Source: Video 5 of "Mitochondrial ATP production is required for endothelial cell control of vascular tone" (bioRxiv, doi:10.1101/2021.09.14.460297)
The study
The authors use arteries from rats and mice, and endothelial cells freshly isolated from them, to test what mitochondrial energy production does in endothelial calcium signalling and control of artery diameter.

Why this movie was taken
It tests endothelial cells without smooth muscle contacts. A sheet of endothelial cells was enzymatically isolated from mesenteric artery (rat; not restated in the video legend) and loaded with Cal-520/AM, a calcium indicator that brightens when calcium rises. The same sheet is given acetylcholine (ACh, 10 µM) before and after oligomycin (2.4 µM), an inhibitor of mitochondrial ATP synthase. An opening card shows brightfield and Cal-520 images. In the 'After oligomycin' section, raw fluorescence (grey) is left and F/F0 (change from baseline; blue 1.0 to red 1.9) right, with traces of five randomly selected cells below; a bar marks ACh. The legend also mentions a heatmap of all 210 cells. Imaging was wide-field, 40x, 10 Hz, 2-minute recordings with 30 s baseline. Bars: 50 µm, 20 s, 5 F/F0. No clock is visible in the frames supplied.

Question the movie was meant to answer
How does calcium in the isolated cells behave when ACh is added, before and after oligomycin?

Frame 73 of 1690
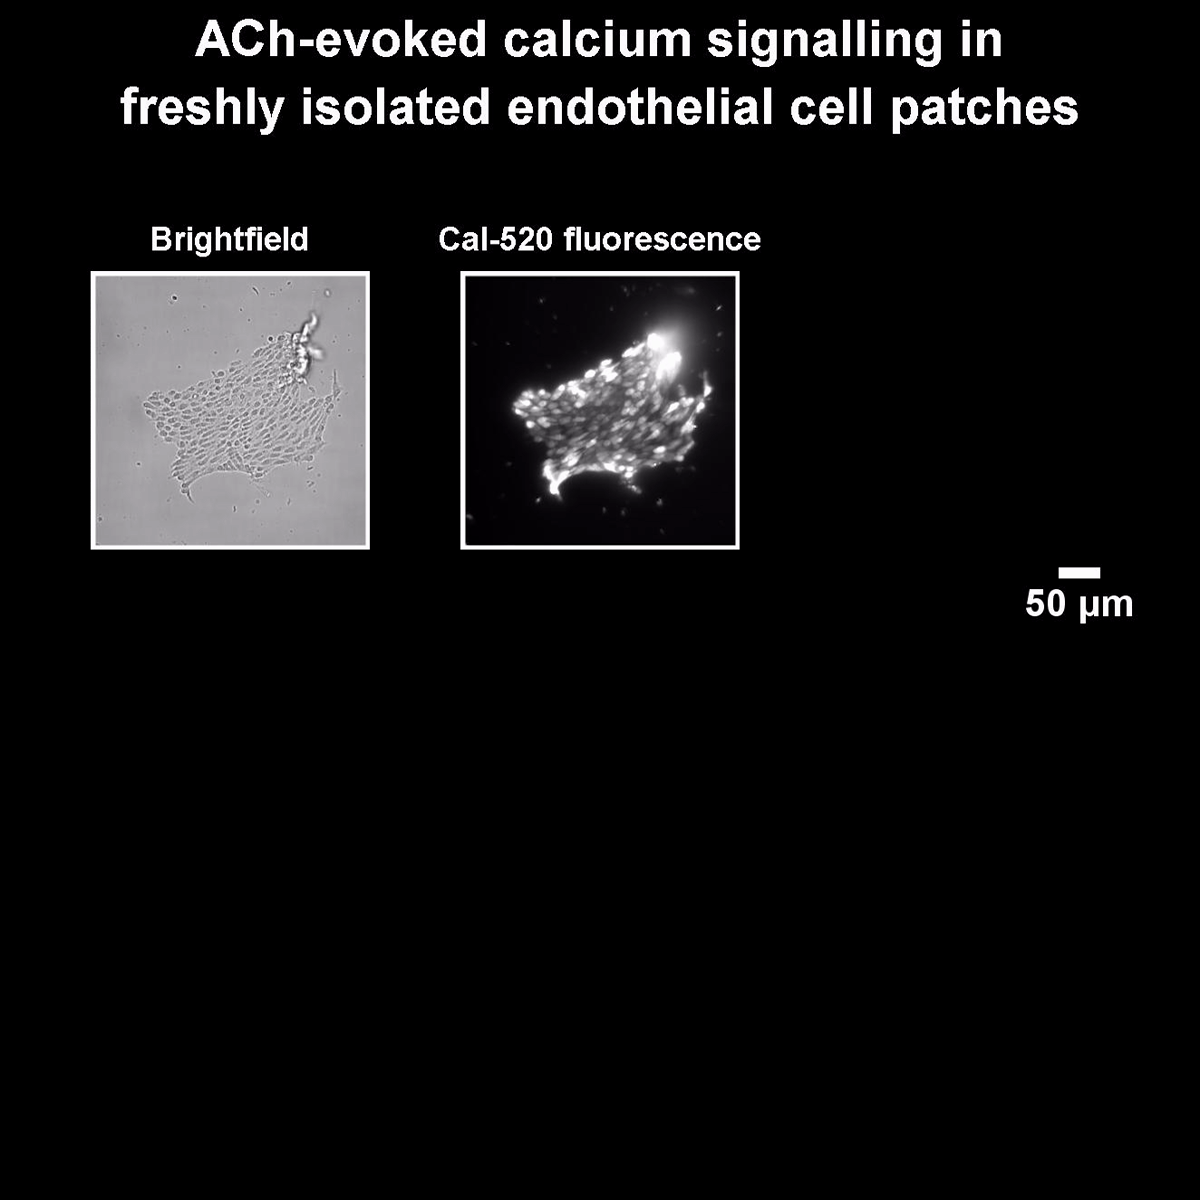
The system is a sheet of endothelium, the artery's inner lining, enzymatically freed from the smooth muscle it normally instructs. In intact arteries, ACh binds endothelial muscarinic (mainly M3) receptors, and Gq and phospholipase C produce IP3, which opens IP3 receptors on the endoplasmic reticulum. The released calcium, sustained by entry from outside, drives nitric oxide production and opens potassium channels, relaxing the muscle. ATP-driven pumps refill the store and extrude calcium, and neighbouring cells can share signals through gap junctions.

The experiment asks whether this signalling needs ATP made by mitochondria, by blocking ATP synthase with oligomycin. Because glycolysis can also supply ATP, a loss of response would suggest dependence on the mitochondrial source. Without smooth muscle, any effect should arise in the endothelium itself.

The sheet has held together: its cells still lie edge to edge, many elongated along a shared axis, while some at the margins look rounder, perhaps from isolation. Cal-520 has loaded throughout. The brightest end coincides with a clump in brightfield, so piled-up, out-of-focus cells probably explain its glare. Raw brightness also varies with dye loading and thickness, so this still card cannot show which cells have higher calcium, or any response yet.

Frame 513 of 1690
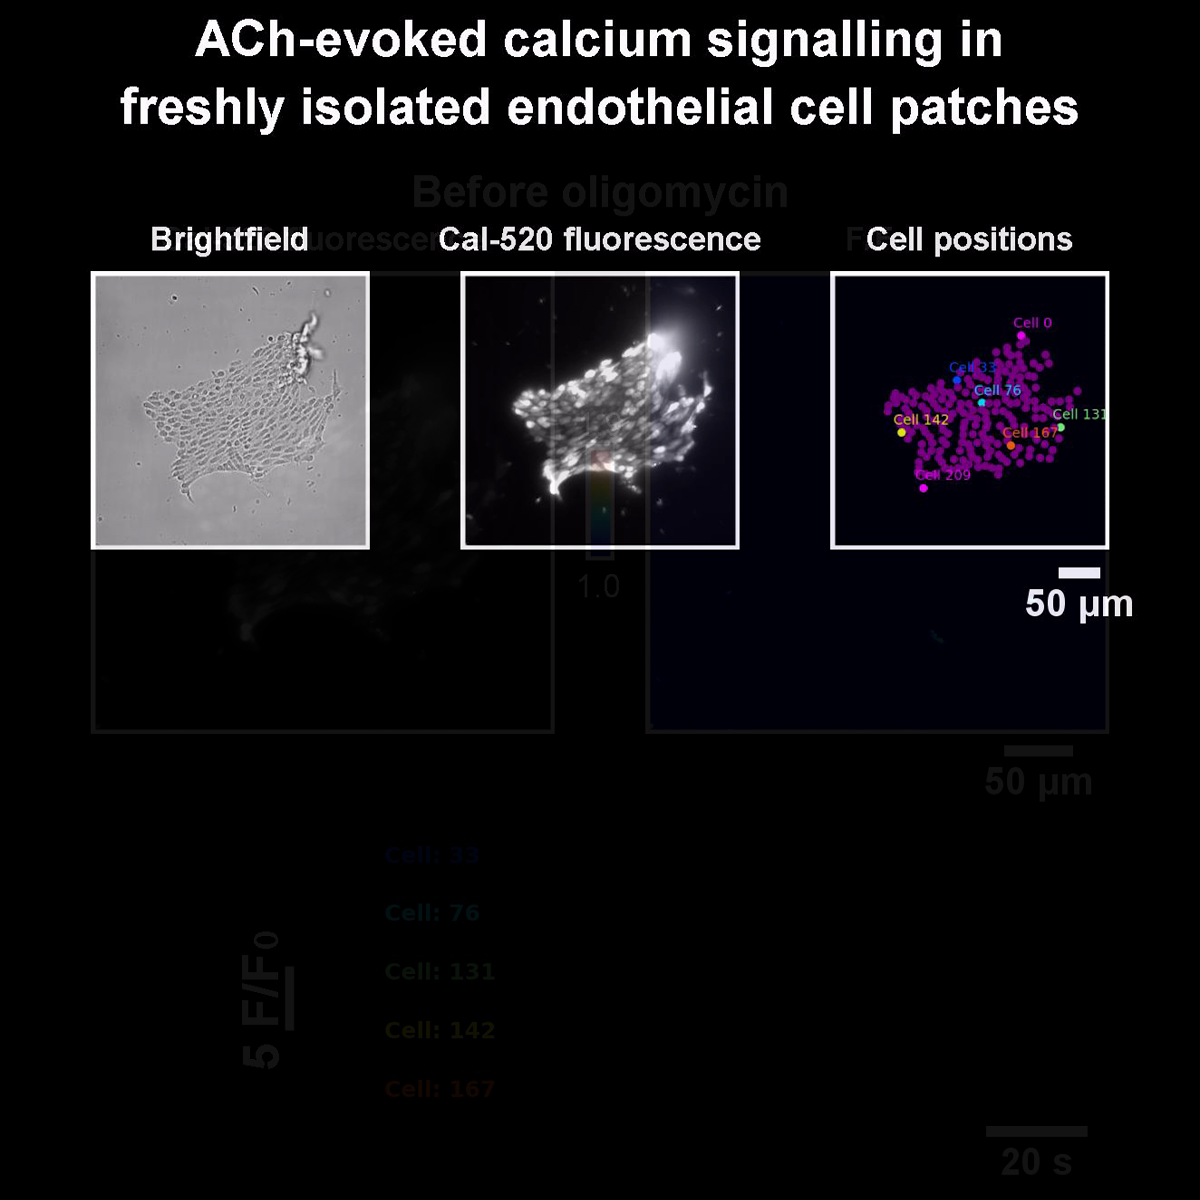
The endothelium has not visibly responded yet: the brightfield and Cal-520 views are still images, and the spread of markers across the sheet is the cell map being drawn, not a calcium wave. The map resolves the sheet into 210 cells (0 to 209), numbered by position rather than by order of activation.

Following cells singly matters because, in intact arteries, neighbouring endothelial cells differ in their sensitivity to ACh, and a sheet average would hide which cells respond, when, and whether they oscillate. The five traced cells sample both margin and interior: 33, 131 and 142 lie at or near edges, while 76 and 167 have neighbours all around. That may help separate a general response from one confined to edge cells stressed by isolation. Dividing each cell's signal by its own baseline should also largely correct for the uneven dye loading noted earlier. The pre-oligomycin recording is only now fading in, too faint to read.

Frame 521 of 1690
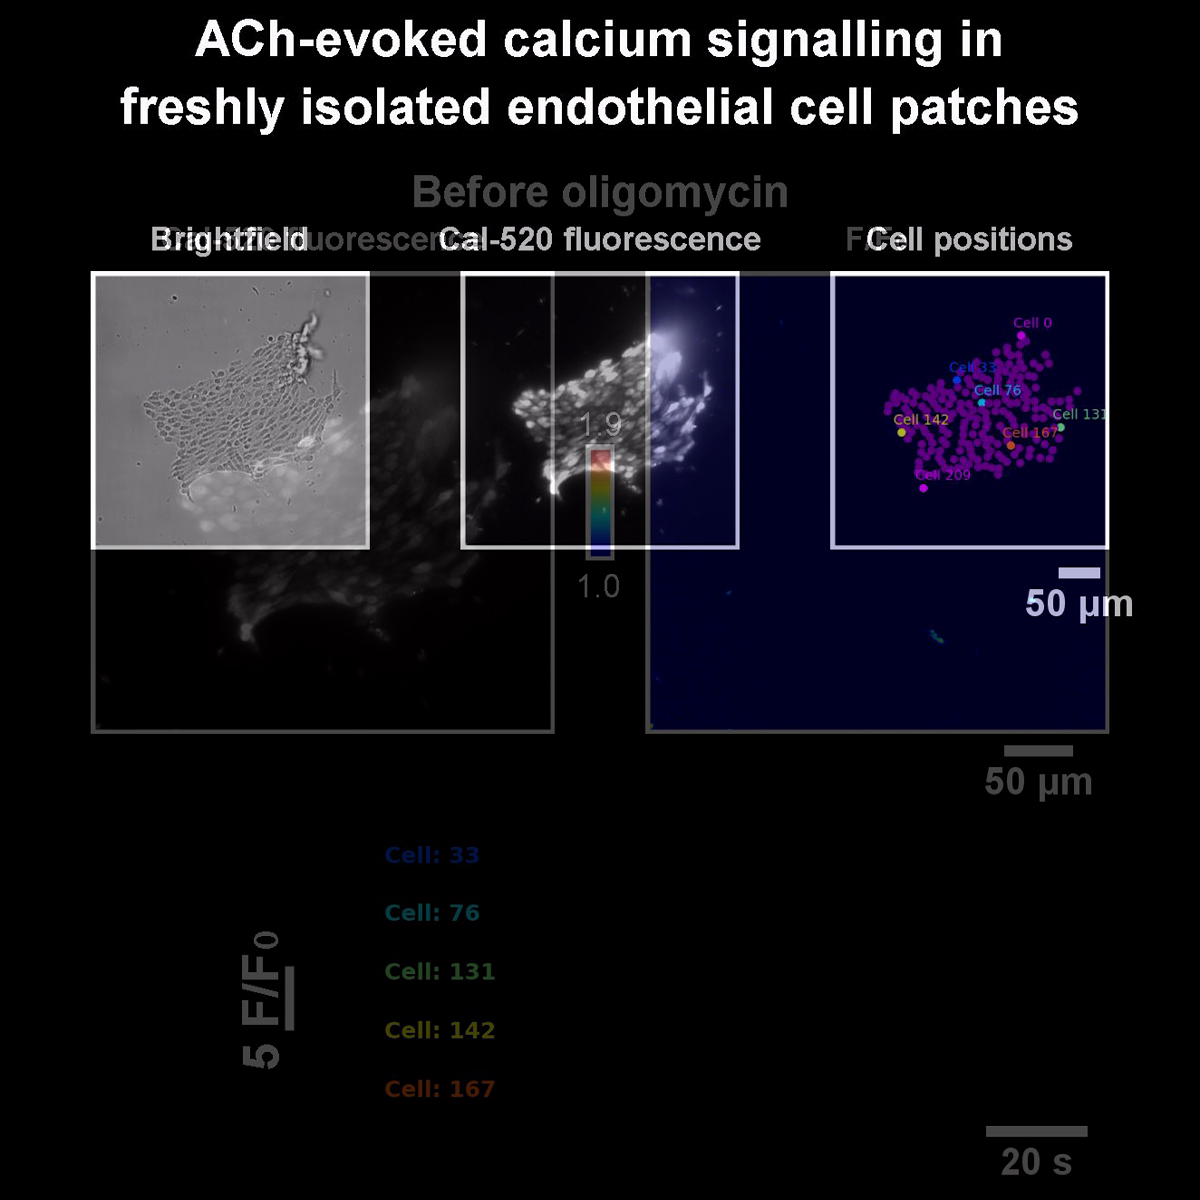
The endothelium's state cannot yet be read at the start of the pre-oligomycin recording. The sheet seems to brighten only because the recording is fading in over the still images, and neither traces nor the ACh bar have appeared. Where the F/F0 view is not overlaid, the lower part of the sheet is as uniform as the background, although its cells are visible and unevenly bright in raw Cal-520.

That uniformity is not good evidence of steady calcium. The reference used for this map is roughly twice these cells' present brightness, so the view is cut off at 1.0 and would hide modest calcium rises. Raw Cal-520 is the better guide, but here it mixes calcium with dye loading and thickness, as suggested earlier.

In resting endothelium generally, ATP-driven pumps keep cytosolic calcium near 100 nM by refilling the endoplasmic reticulum and exporting calcium, offsetting slow leaks. These cells are probably doing the same, but one faint view cannot rule out spontaneous events.

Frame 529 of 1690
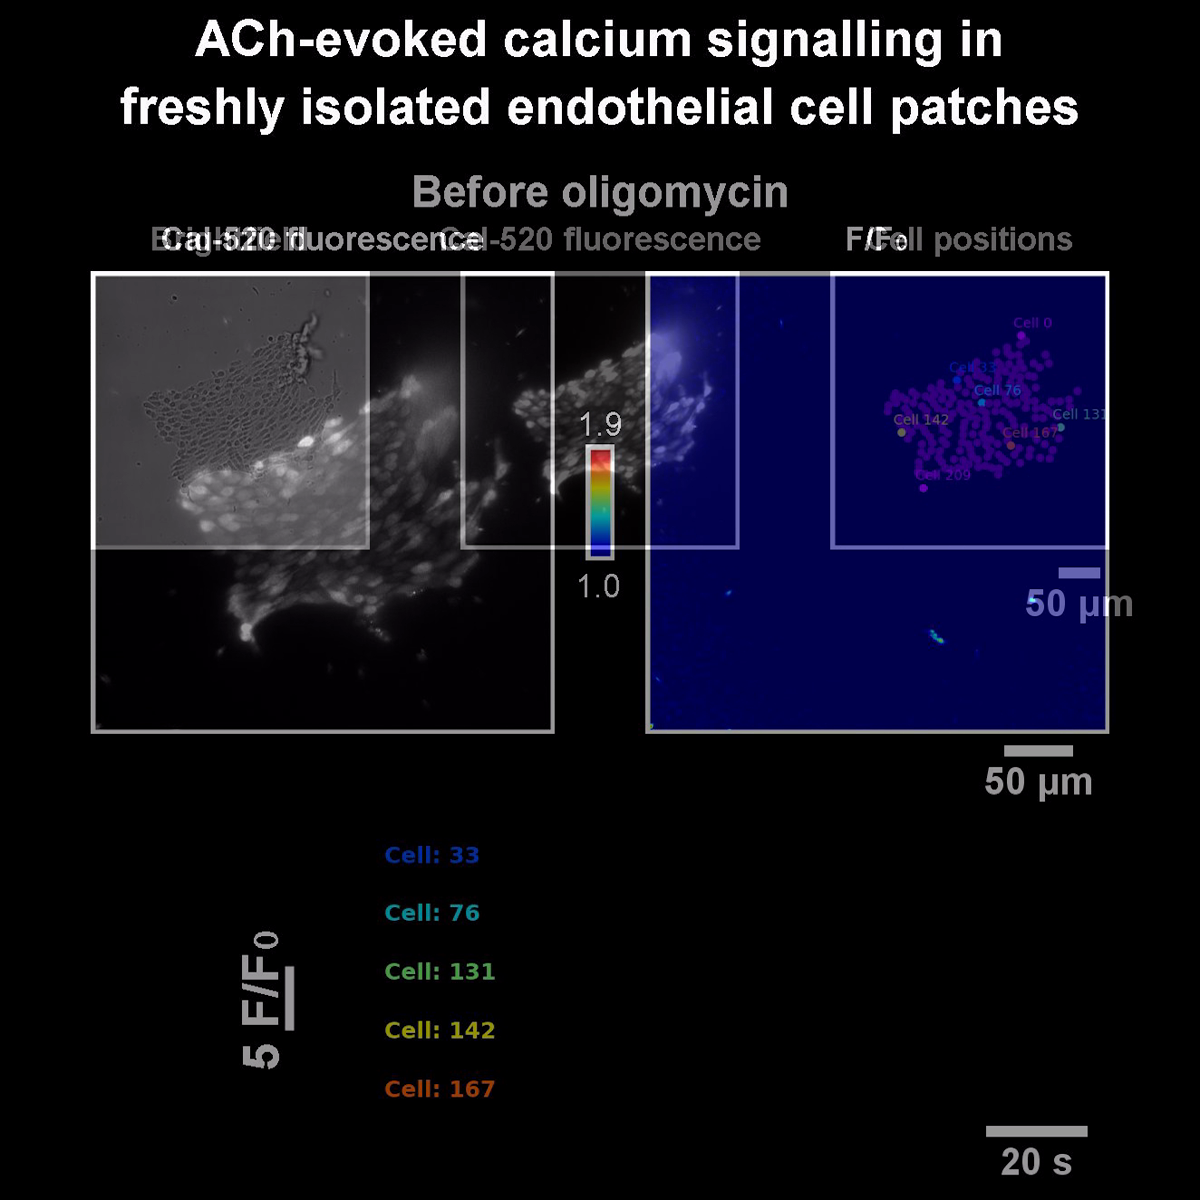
The endothelium shows no calcium response that can be read yet. Its apparent brightening is the recording fading in, and no trace or ACh bar has appeared.

The rounder cells at one end of the sheet are among the brightest in raw Cal-520, while the unobstructed part of that end stays at 1.0 in F/F0. Because the map's reference lies well above these cells' present brightness, that does not show they are at rest; it shows only that they are not far above it. More dye or a thicker cell body probably explains their brightness, although stress from isolation could have left calcium high.

The one distinct spot above the map's floor matches a small fragment just beyond the sheet's free edge. It stays in place and strengthens only with the fade, so it is probably debris that shifted slightly or a cell remnant, not a signal starting in the endothelium. How quiet the sheet really is before ACh must come from raw Cal-520 followed over time.

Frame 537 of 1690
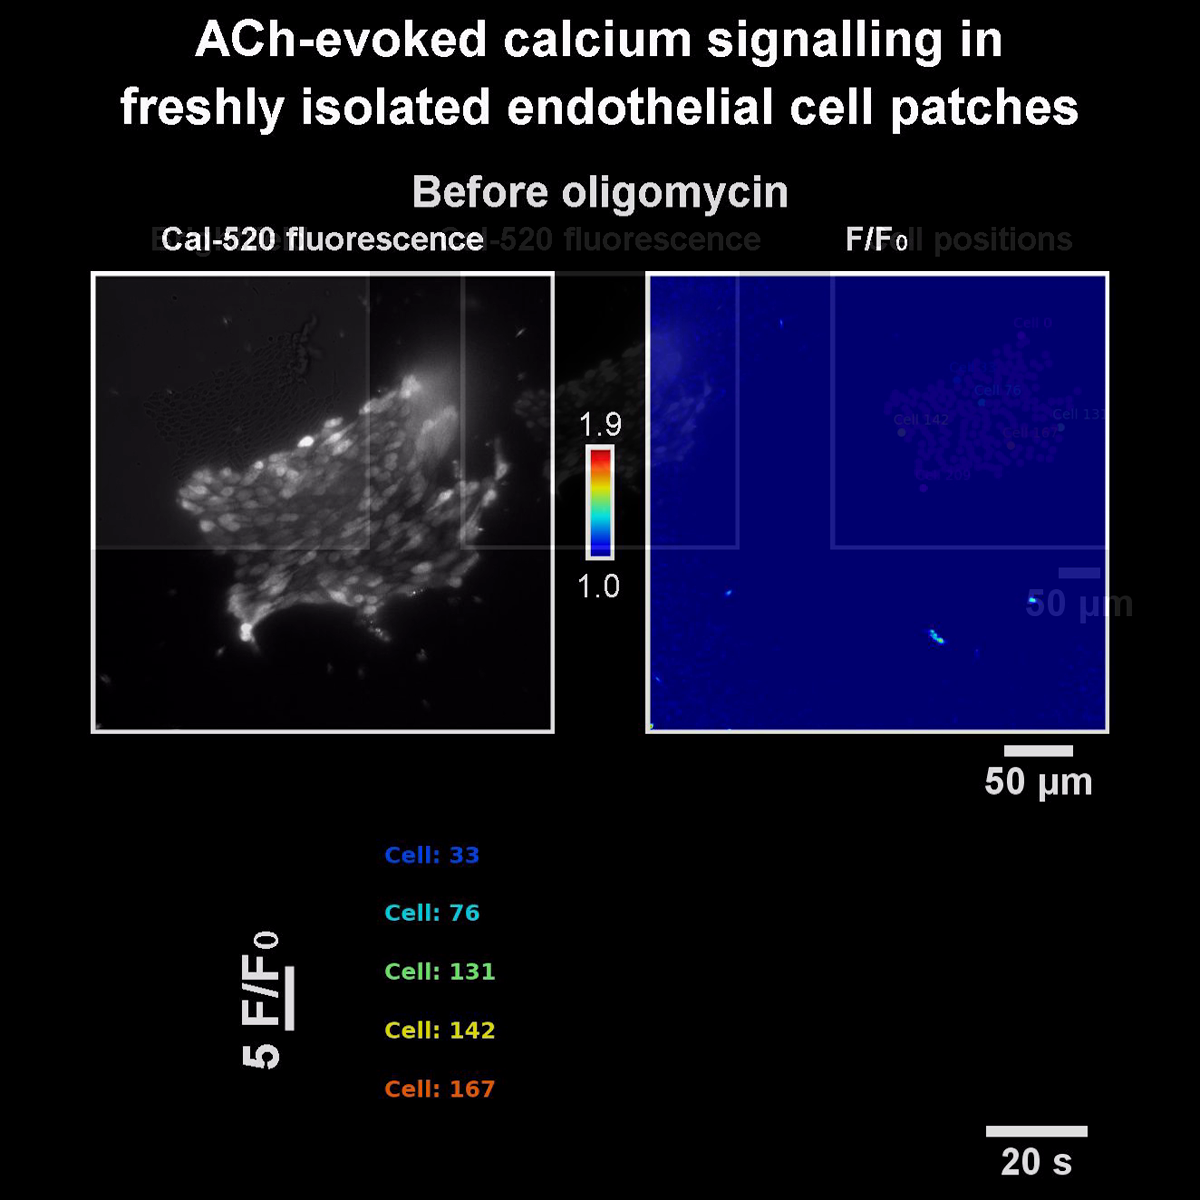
The endothelium shows no large calcium event, and this can now be seen across almost the whole sheet rather than only its lower part. With the overlays nearly gone, interior and margin cells alike stay at the floor of the F/F0 map, despite very different raw Cal-520 brightness. Since the map's reference sits well above rest, this excludes only strong activity; a cell briefly raising its calcium by half would not appear. The few small spots above the floor lie off the sheet, which supports the earlier reading of debris or cell remnants.

The images look the same throughout the fade, so this is probably a single held moment rather than several seconds of quiet, and cannot show how often these cells fire spontaneously. In intact endothelium, IP3-receptor release can occur without agonist and stay confined to single cells (PMC4836367). The coming baseline will test this, if raw Cal-520 is followed cell by cell; five traces sample only a few cells. Neither ACh nor oligomycin has been shown acting yet.

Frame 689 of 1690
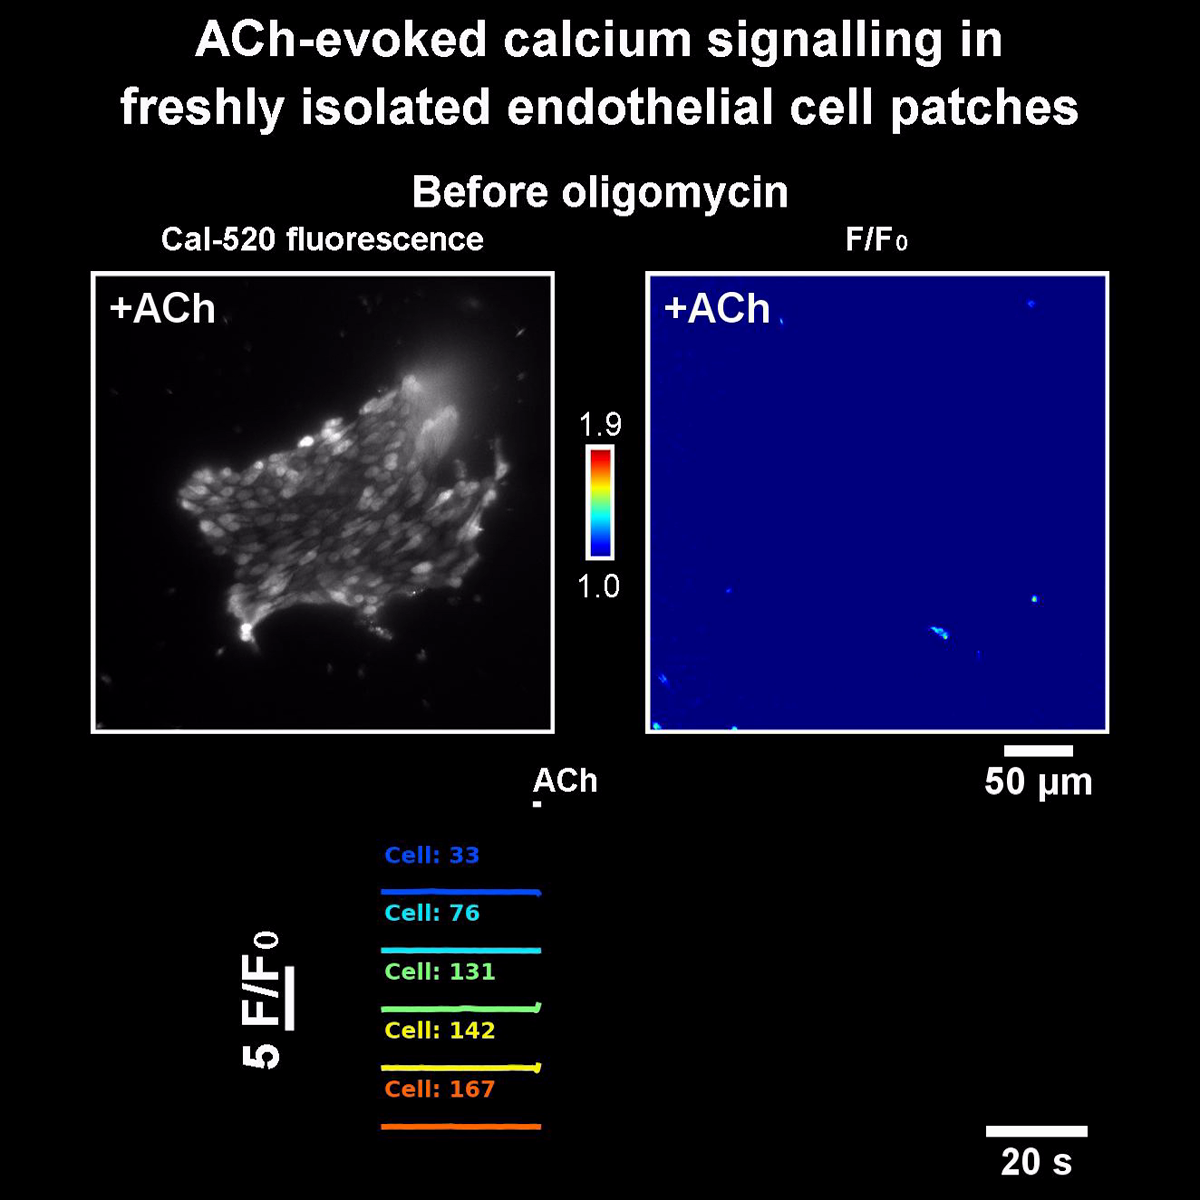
The endothelium is spontaneously active through the roughly 30 s baseline, and ACh is now starting to act. All five traced cells run nearly flat, but in raw Cal-520 about 18 of some 200 cells brighten briefly and separately, by roughly a fifth to four-fifths above their own resting level. The strongest is an interior cell near one margin about 4 s before ACh. Most events fade within a few seconds without recruiting neighbours, which fits confined IP3-receptor release like that seen in intact artery endothelium (PMC4836367). The F/F0 map misses them because its reference lies at about twice resting brightness.

About 1.5 s after the ACh bar starts, a handful of well-separated cells, at the tip, along both margins and inside the sheet, are already rising together in raw Cal-520. They include 131 and 142, each some 40-50% above rest, matching the upturns at the ends of their traces, while 33, 76 and 167 have not moved. Their early start probably reflects higher ACh sensitivity or earlier arrival of the solution. The rest of the sheet has yet to build enough IP3 for release.

